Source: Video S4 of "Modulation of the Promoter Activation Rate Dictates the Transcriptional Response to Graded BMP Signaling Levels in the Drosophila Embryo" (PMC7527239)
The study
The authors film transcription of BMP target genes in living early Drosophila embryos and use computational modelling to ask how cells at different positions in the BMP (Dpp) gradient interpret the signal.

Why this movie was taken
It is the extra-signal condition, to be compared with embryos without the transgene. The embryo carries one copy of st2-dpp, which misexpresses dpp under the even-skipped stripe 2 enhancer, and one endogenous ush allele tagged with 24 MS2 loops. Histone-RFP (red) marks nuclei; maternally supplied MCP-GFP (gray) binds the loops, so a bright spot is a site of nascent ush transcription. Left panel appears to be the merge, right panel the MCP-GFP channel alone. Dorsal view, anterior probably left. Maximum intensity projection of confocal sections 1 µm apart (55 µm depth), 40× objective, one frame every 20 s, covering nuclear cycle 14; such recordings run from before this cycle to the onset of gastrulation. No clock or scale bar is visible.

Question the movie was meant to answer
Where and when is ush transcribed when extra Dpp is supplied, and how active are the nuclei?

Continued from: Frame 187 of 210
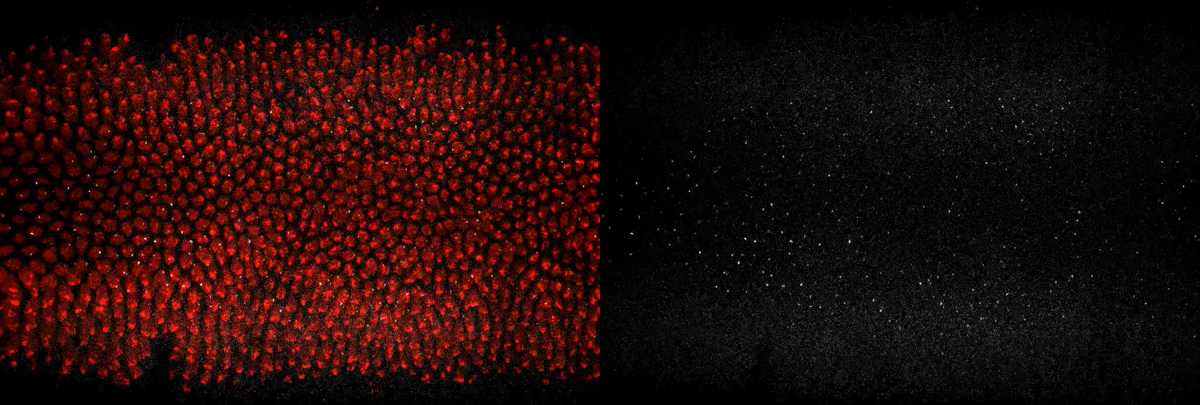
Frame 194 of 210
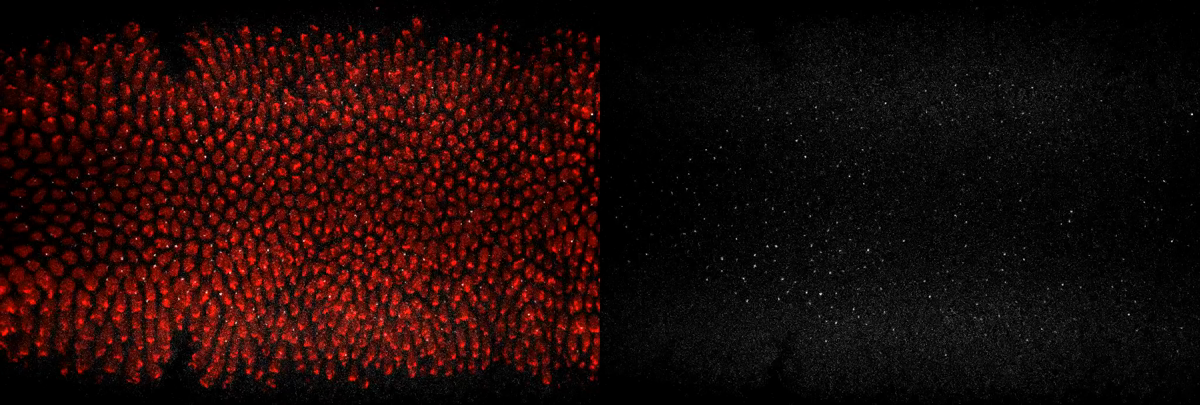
The embryo is advancing gastrulation while local ush activity persists. Over a little more than two minutes, the cephalic furrow becomes better paired: the notch that appeared later deepens and now resembles its partner, but neither has reached the dorsal midline. Both notches and the surrounding nuclei shift posteriorly by about one nuclear width, while nuclei near the posterior edge shift anteriorly by almost as much, so the dorsal trunk is being compressed from both ends rather than drifting. Trunk nuclei on both flanks also move away from the midline, so the tissue widens as it shortens. Cells shortening and moving inward at the furrow probably pull on their neighbours, and early germ-band extension probably pushes from behind. Nuclei just behind the notches tilt into oblique rows while anterior dorsal nuclei become more widely spaced.

MCP-GFP sites remain concentrated around and just behind the furrow and move with their nuclei, with sparse sites in the trunk, and their number stays near 200. Sites and diffuse MCP-GFP brighten and dim together from frame to frame, so these swings are probably detection changes. The persistent anterior group need not reflect stripe 2-driven Dpp, since the paper's embryo without the transgene keeps one too.

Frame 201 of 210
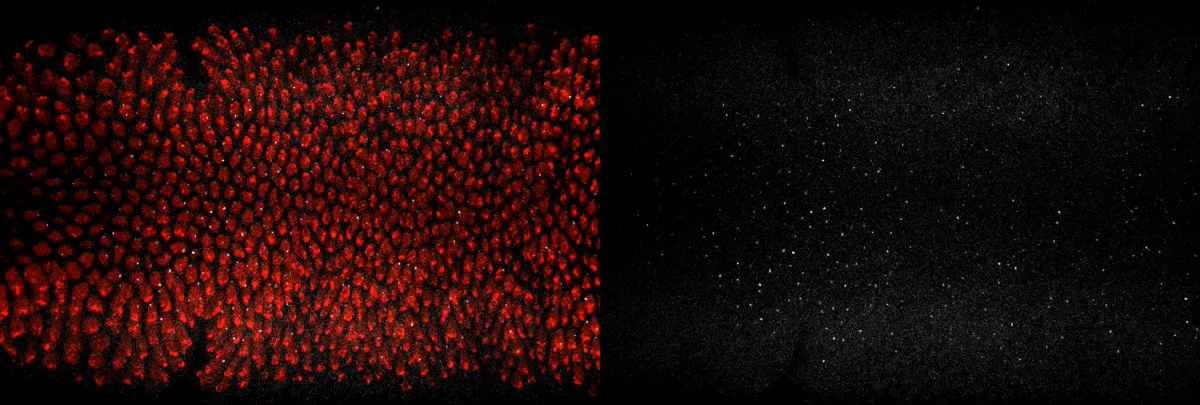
The embryo's gastrulation movements continue to converge on the dorsal trunk. Over a little more than two minutes, the paired cephalic-furrow notches and nearby nuclei keep shifting posteriorly, while nuclei at the posterior move anteriorly, now slightly faster than the anterior ones. The anterior-directed motion fits early germ-band extension, known to push the posterior plate over the dorsal side. Trunk nuclei become narrower along the body axis and keep spreading away from the midline, probably because their cells are compressed lengthwise and give way sideways; cells drawn ventrally during gastrulation could add to this. Nuclei also thin out along a developing posterior boundary, which could mark an incipient fold. Neither furrow notch has reached the midline.

MCP-GFP sites still concentrate around and just behind the furrow, and others persist near the posterior end, with little change beyond frame-to-frame brightness swings. The tagged ush allele therefore stays locally active about 65 minutes after mitosis. The posterior sites lie far from stripe 2 and probably reflect endogenous signalling.

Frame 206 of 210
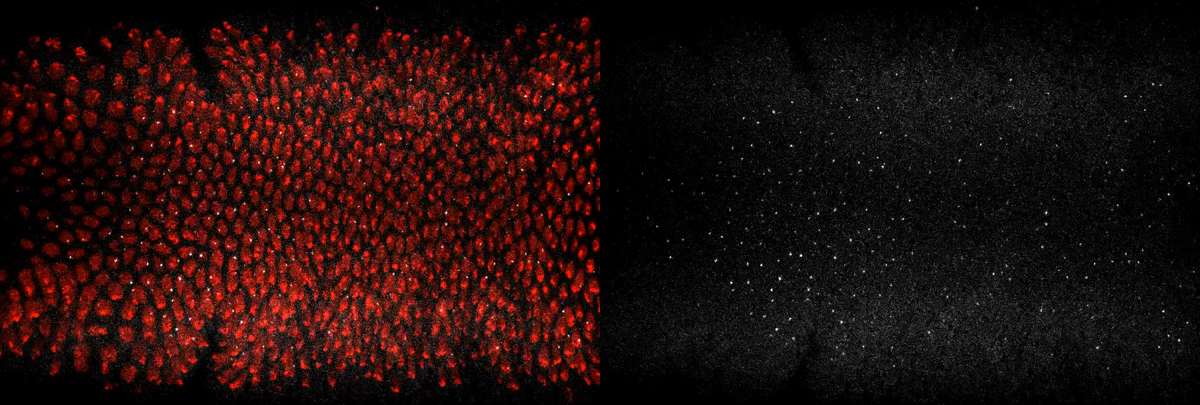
The embryo continues to compress its dorsal trunk from both ends. Over 100 s, the paired cephalic-furrow notches shift farther posteriorly while nuclei near the posterior boundary move anteriorly by about one nuclear width, keeping the same neighbours. This supports early germ-band extension meeting anterior tissue drawn toward the furrow. The nucleus-poor posterior boundary moves with its neighbours but does not clearly deepen, so an incipient fold there remains a guess. The notches also stay lateral.

A few head nuclei on the flanks, ahead of the furrow, now enter mitosis. Having looked round and evenly filled, they break up within about a minute into bright threads and clumps of Histone-RFP, as chromosomes do when they condense. At about 67 minutes after the last division this fits the first cycle 14 mitotic domains, which other work places in the head during gastrulation [PMC12527948]. Trunk nuclei stay in interphase.

The tagged ush allele remains active in the same broad places: densest around and just behind the furrow, sparse in the trunk, with some posterior sites. MCP-GFP sites look brighter toward the end, but the diffuse signal rises with them, so this is probably detection rather than renewed activation.

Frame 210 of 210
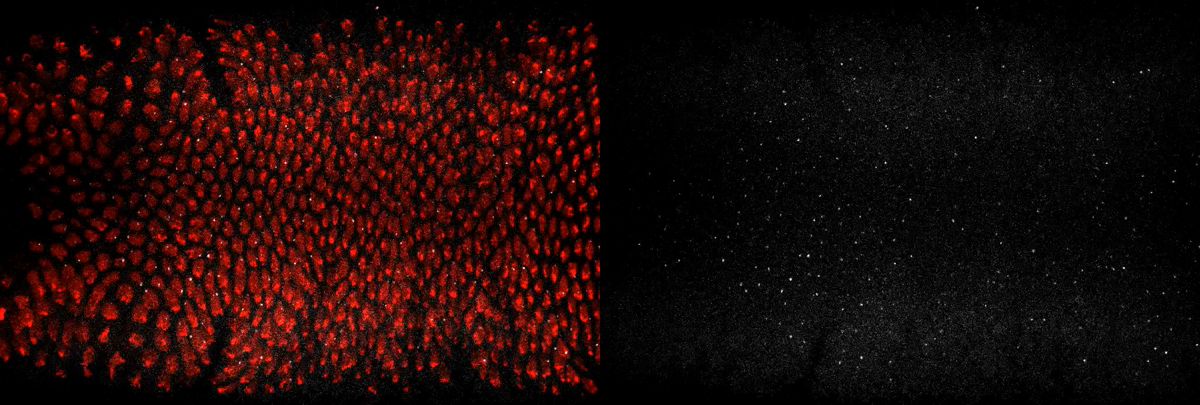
The embryo is still compressing its dorsal trunk as gastrulation advances. Over 80 s, posterior nuclei keep moving anteriorly with the same neighbours while the cephalic-furrow notches edge posteriorly, still short of the midline. Anterior dorsal nuclei thin out, probably because tissue is drawn toward the furrow or falls out of the imaged depth.

More head nuclei on both flanks, ahead of the furrow, condense their chromosomes. The earliest become compact, ragged Histone-RFP clumps, and a few form short, bright bars that look like metaphase plates seen edge-on. This strengthens the reading of cycle 14 mitotic domains beginning at about 68 minutes. No separating chromosomes are clear, and trunk nuclei stay in interphase.

MCP-GFP sites dim with the diffuse signal, so this fading is probably mostly detection. Tagged ush remains most active around and behind the furrow, with fewer posterior sites. The recording thus ends with a lingering anterior response. The paper's embryo without the transgene also keeps late anterior sites, so this persistence cannot be credited to extra Dpp; comparing its strength would need measured intensities from several embryos.

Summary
In the early embryo, BMP ligand made dorsally is concentrated toward the midline; receptors phosphorylate Mad, which enters nuclei with Medea and switches on targets such as ush (known from other work). Here stripe 2-driven Dpp adds an anterior source. Nuclei divided during the first two minutes, in waves from both ends, then stayed in interphase, swelling and probably elongating as cellularisation proceeded.

Tagged ush stayed undetectable until about 23 minutes after mitosis, when scattered nuclei, mostly anterior, gained single MCP-GFP sites. By about 34 minutes some 450 nuclei were active, the anterior filled and the trunk and posterior catching up. Nearly all of a band about 14 nuclei wide was active by 42 minutes, while far lateral nuclei stayed mostly silent. The outermost rows switched off first, by 49 minutes; the trunk and posterior midline emptied by about 56 minutes, after which roughly 200 sites persisted, densest around and behind the probable cephalic furrow. The furrow began on one flank at about 54 minutes and was paired by about 60. Tissue from both ends then compressed the dorsal trunk, which widened, and a few head nuclei entered mitosis before recording ended at about 68 minutes.

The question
The movie answers partly. It shows where and when ush is detectably transcribed: anterior onset (frames 71–79), a broad dorsal domain (107–134), loss from the lateral edges (134–155), then from the trunk and posterior midline (155–174), and a lasting remnant (174–210). The domain never visibly spread outward after filling.

Set against the paper's embryo without the transgene (Video S1), the clearest difference is width: about 14 nuclei here against roughly 8 to 11. Onset is not clearly earlier, since both embryos start about 23–25 minutes after mitosis. The anterior lead, the late anterior persistence and the thinning trunk midline all occur in the control too, so they are not evidence for extra Dpp.

Activity per nucleus is only qualitative: usually one site, often persistent, brightest mid-cycle. Brightness swings, bleaching, depth and different display settings prevent firm output comparisons, and the anterior midline was unsampled early. One embryo of each kind cannot fix how much wider or stronger transcription becomes.

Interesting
1. The domain narrowed from its edges, yet the trunk midline then lost most ush sites while its flanks kept some (frames 134–187). Edge loss fits BMP signalling sharpening dorsally; the midline loss does not. Midline nuclei may gain a repressor, lose a co-activator, or hide sites at depth. Confidence is good for the pattern, which the control shares at the midline, and low for the cause. Imaging pMad with ush transcription, or using a constitutive MS2 reporter as a depth control, would test this.

2. Neighbouring nuclei switched on separately rather than as a front (frames 71–90). Stochastic promoter activation near a pMad threshold could explain it. Confidence is moderate, because detection limits could mimic scatter; an apparent doubling at frame 80 was a brightness jump. Tagging both alleles in different colours would separate allele-intrinsic noise from differences between nuclei.

3. ush sites moved with their nuclei during gastrulation (frames 187–210), so the response outlasts early tissue movement. Head nuclei on the flanks condensed their chromosomes from about frame 204. Confidence is good for both, but no chromosome separation was seen. Longer imaging would show whether mitosis switches these alleles off.

